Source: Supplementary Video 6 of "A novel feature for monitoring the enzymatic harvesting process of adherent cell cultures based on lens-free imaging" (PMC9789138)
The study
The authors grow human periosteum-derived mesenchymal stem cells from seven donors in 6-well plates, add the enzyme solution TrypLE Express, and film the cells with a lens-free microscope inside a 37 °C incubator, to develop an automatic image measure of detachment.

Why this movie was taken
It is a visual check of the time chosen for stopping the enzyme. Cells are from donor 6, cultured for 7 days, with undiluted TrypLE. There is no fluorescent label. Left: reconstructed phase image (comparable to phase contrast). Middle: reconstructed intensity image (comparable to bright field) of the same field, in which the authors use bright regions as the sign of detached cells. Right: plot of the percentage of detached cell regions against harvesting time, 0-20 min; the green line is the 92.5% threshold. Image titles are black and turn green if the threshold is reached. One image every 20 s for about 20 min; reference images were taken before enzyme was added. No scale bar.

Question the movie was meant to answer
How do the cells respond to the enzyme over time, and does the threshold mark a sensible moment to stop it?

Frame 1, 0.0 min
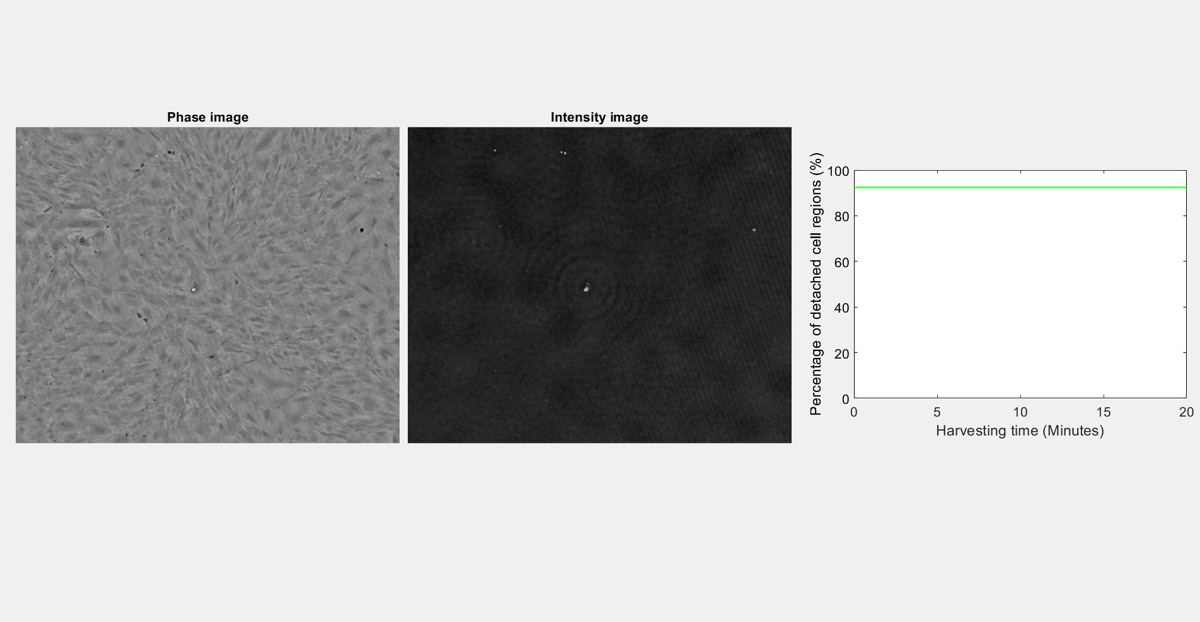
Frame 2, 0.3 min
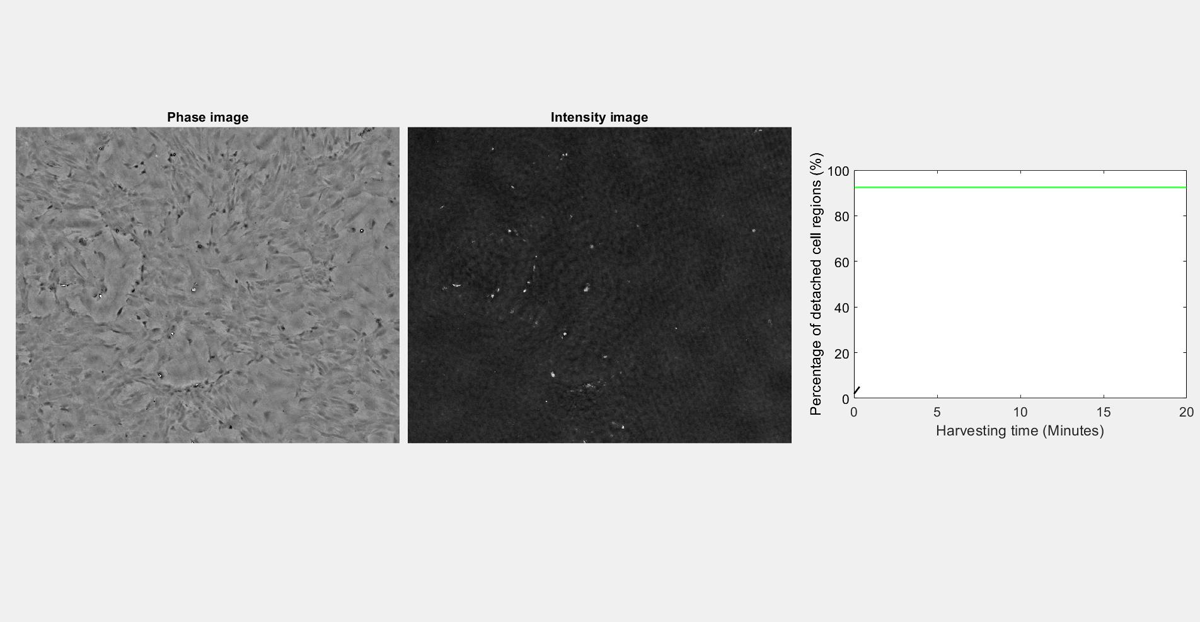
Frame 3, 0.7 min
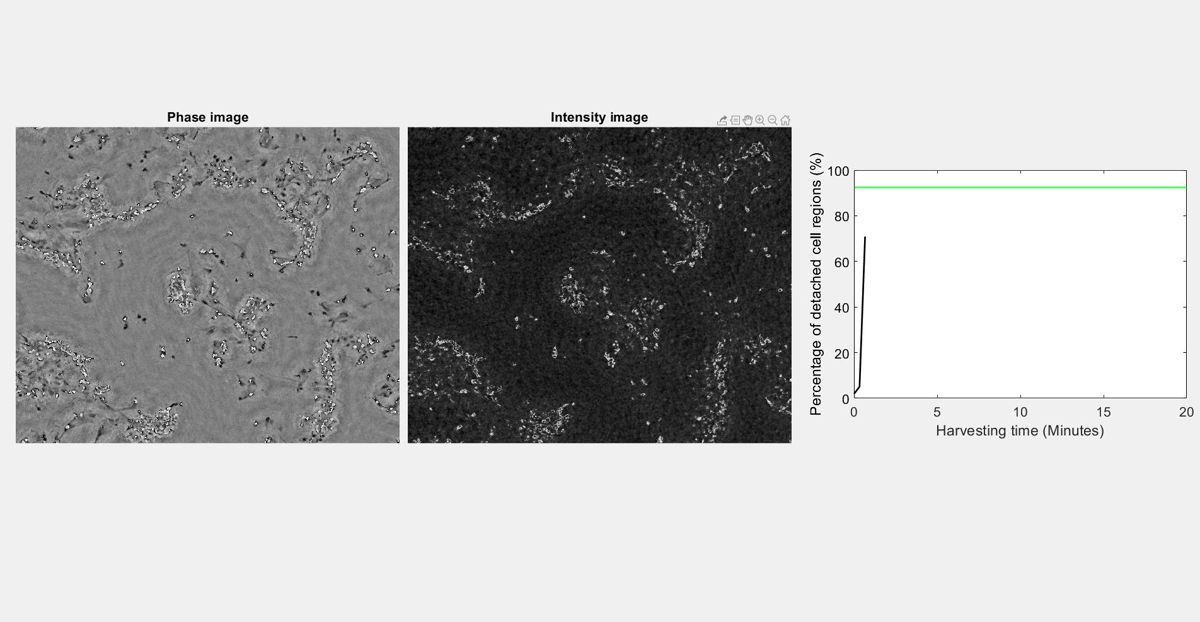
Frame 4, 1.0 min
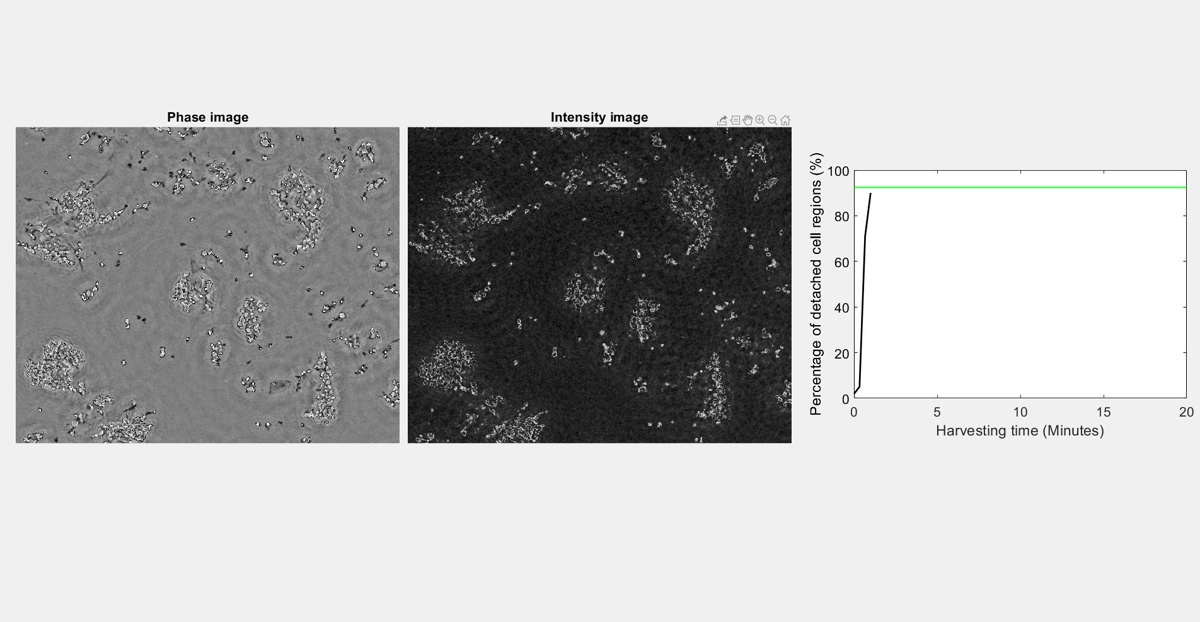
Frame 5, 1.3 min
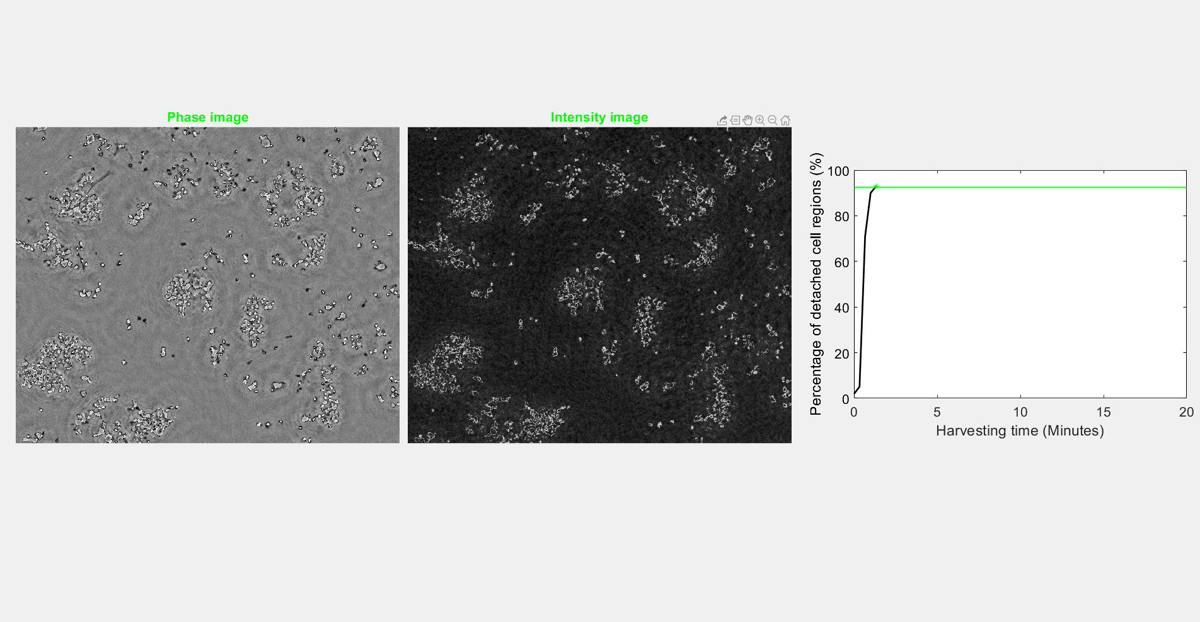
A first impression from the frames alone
Sheet opens at a few holes with cell-beaded rims and retracts like a dewetting film. Seen: at 0.3 min a few smooth patches appear with rounding cells beading curved rims. At 0.7 min much larger bare areas cover roughly the same places, bounded by curved bands, and by 1.0 min the bands have drawn into islands. Established: cells that lose only their own anchors round up in place. Inference: anchors to the plastic failed before cell-cell and matrix links, so the sheet behaved as one tensed film in which a few weak sites set where it tore. The match between first holes and later bare areas is judged by eye across one 20 s gap, and fluid shear from adding enzyme could contribute.

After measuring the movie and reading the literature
Enzyme tears one donor's cell sheet into islands
In one filmed well, a continuous sheet of cells opened at several places within a minute of adding a cell-releasing enzyme and drew into separate clumps, while in five filmed wells from other donors the cells rounded up roughly where they sat.

What could not be tested comes first: nothing here perturbs myosin, matrix or junctions, the collapse falls within two 20 s steps, and tracking failed in the decisive one (11 of 64 isolated cells matched). The mechanism is therefore inference.

The observation is real in this well. Before enzyme, donor-6 cells form a continuous sheet. At 0.3 min two large smooth openings, and several smaller or less certain ones, are edged by curved rims of dark, rounding cells. Loss of the original pattern covers 8.8% of the field in ten patches, the largest about 290 um across; elsewhere median displacement is zero. By 0.7 min bare ground surrounds curved bands, and by 1.0 min they have drawn into islands. The largest empty radius goes 17, 37, 53 pixels. Early patches overlap later bare ground, 78% against 37% of the field (p=0.002). This is partly trivial, since holes stay open, and most later bare ground lay outside the patches.

In 0 of 5 other movies (donors 1-5) did this happen; cells rounded roughly in place without large voids. The correlation measure does register their change, over about half the field or more by frames 5-6 in the four undiluted wells. Only one of the five matches this culture age and enzyme strength. Stills of two other donor-6 wells show clumps but not the tearing.

The first reader's reading is partly supported. Sheet beside holes shifted outward on 4 of 4 sides, which favours local release of tension. Against it: the shifts are sub-pixel, weak on two sides and rise again at the farthest distances (0.06 then 0.22 px). The sheet away from holes was still anchored, so 'one tensed film' overstates that stage. Pre-enzyme structure did not predict hole sites after correction. Stranded single cells were still at 0.7-1.3 min (12 of 25 and 23 of 28 matched), which argues against late sweeping by liquid but not against early shear. Enzyme was poured into an aspirated well, so flow remains the main rival, at about 25%.

The paper reports and plots donor-6 clumping and abrupt release and shows sheet-then-clump stills, not the holes or retraction, in what I opened; Fig. 6 was not opened. Nearest known work opened is PMC10008632: contractile smooth muscle sheets open holes and dewet into clusters over days. What is left is a rapid, enzyme-triggered case in one well. One-second imaging with gentle enzyme exchange, with and without blebbistatin, would decide it.

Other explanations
1. Fluid shear or re-wetting of a nearly dry well (about 25% as main cause; may help in any case). For: PBS was aspirated and 1 ml TrypLE added to the 'dry' well between two acquisitions; the step when flow would act, frames 2-3, could not be tracked, and its 11 matched isolated cells moved by (+1.9, -2.0) px on average. Against: outward shift on 4 of 4 sides; isolated cells stationary at frames 3-5, though this is after most of the collapse; the same protocol gave no such holes in 5 of 5 other wells; donor 6 released in 1.7-2.3 min in 5 of 5 conditions (Fig. 8a), which argues against one pouring accident but not against a weakly held sheet torn by flow.
2. Cells round independently and are then swept together (about 5%). Against: openings and rims at 0.3 min precede general rounding. Not excluded within a 20 s gap.
3. Uneven enzyme access or local adhesion, without stored tension (about 5% as sole cause; may choose sites). Against: margins shift outward.
4. Reconstruction, drift or splicing artefact (under 1%): registration within 0.6 px; same structures in the intensity panel.

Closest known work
Nearest, opened (passages read): PMC10008632. Smooth muscle sheets open holes under their own contractility, modelled as brittle fracture and active dewetting into clusters; blebbistatin slows or blocks it. Same: hole, retraction, clusters. Differs: no enzyme, multilayers, days, hole-edge cell speeds about 150 um/h. Left as new: the same sequence seen in one MSC well during enzymatic release, within about 40 s, with tension untested.
PMC9789138 (source, opened): donor-6 clumping and abrupt release, without the tearing step.
PMC8046983 (abstract only): MSC sheets released by cooling contract 2.4-fold in diameter on release of tension; no enzyme or holes.
PMC13469578 (abstract only): modelled spontaneous holes in monolayers; no enzyme.

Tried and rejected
Local-contrast map could not separate holes from flat sheet; replaced by correlation with frame 1. Hole sites against pre-enzyme structure: texture p=0.08, dark-cell fraction p=0.11, alignment coherence 0.23 against 0.28, p=0.025; none survives correction for three tests, so weak sites are not predicted. Rim speed not reported: rims cannot be matched across 20 s. Tracking frames 2-3 failed (11 of 64 isolated objects, 17 of 122 band points), and band displacements sit near the search limit and are not used; since bands rarely matched, the tracker had no firm positive control for large motion. Matched isolated cells are biased towards still ones. Seven searches, titles and abstracts only, found no hole-led tearing during enzymatic harvest.

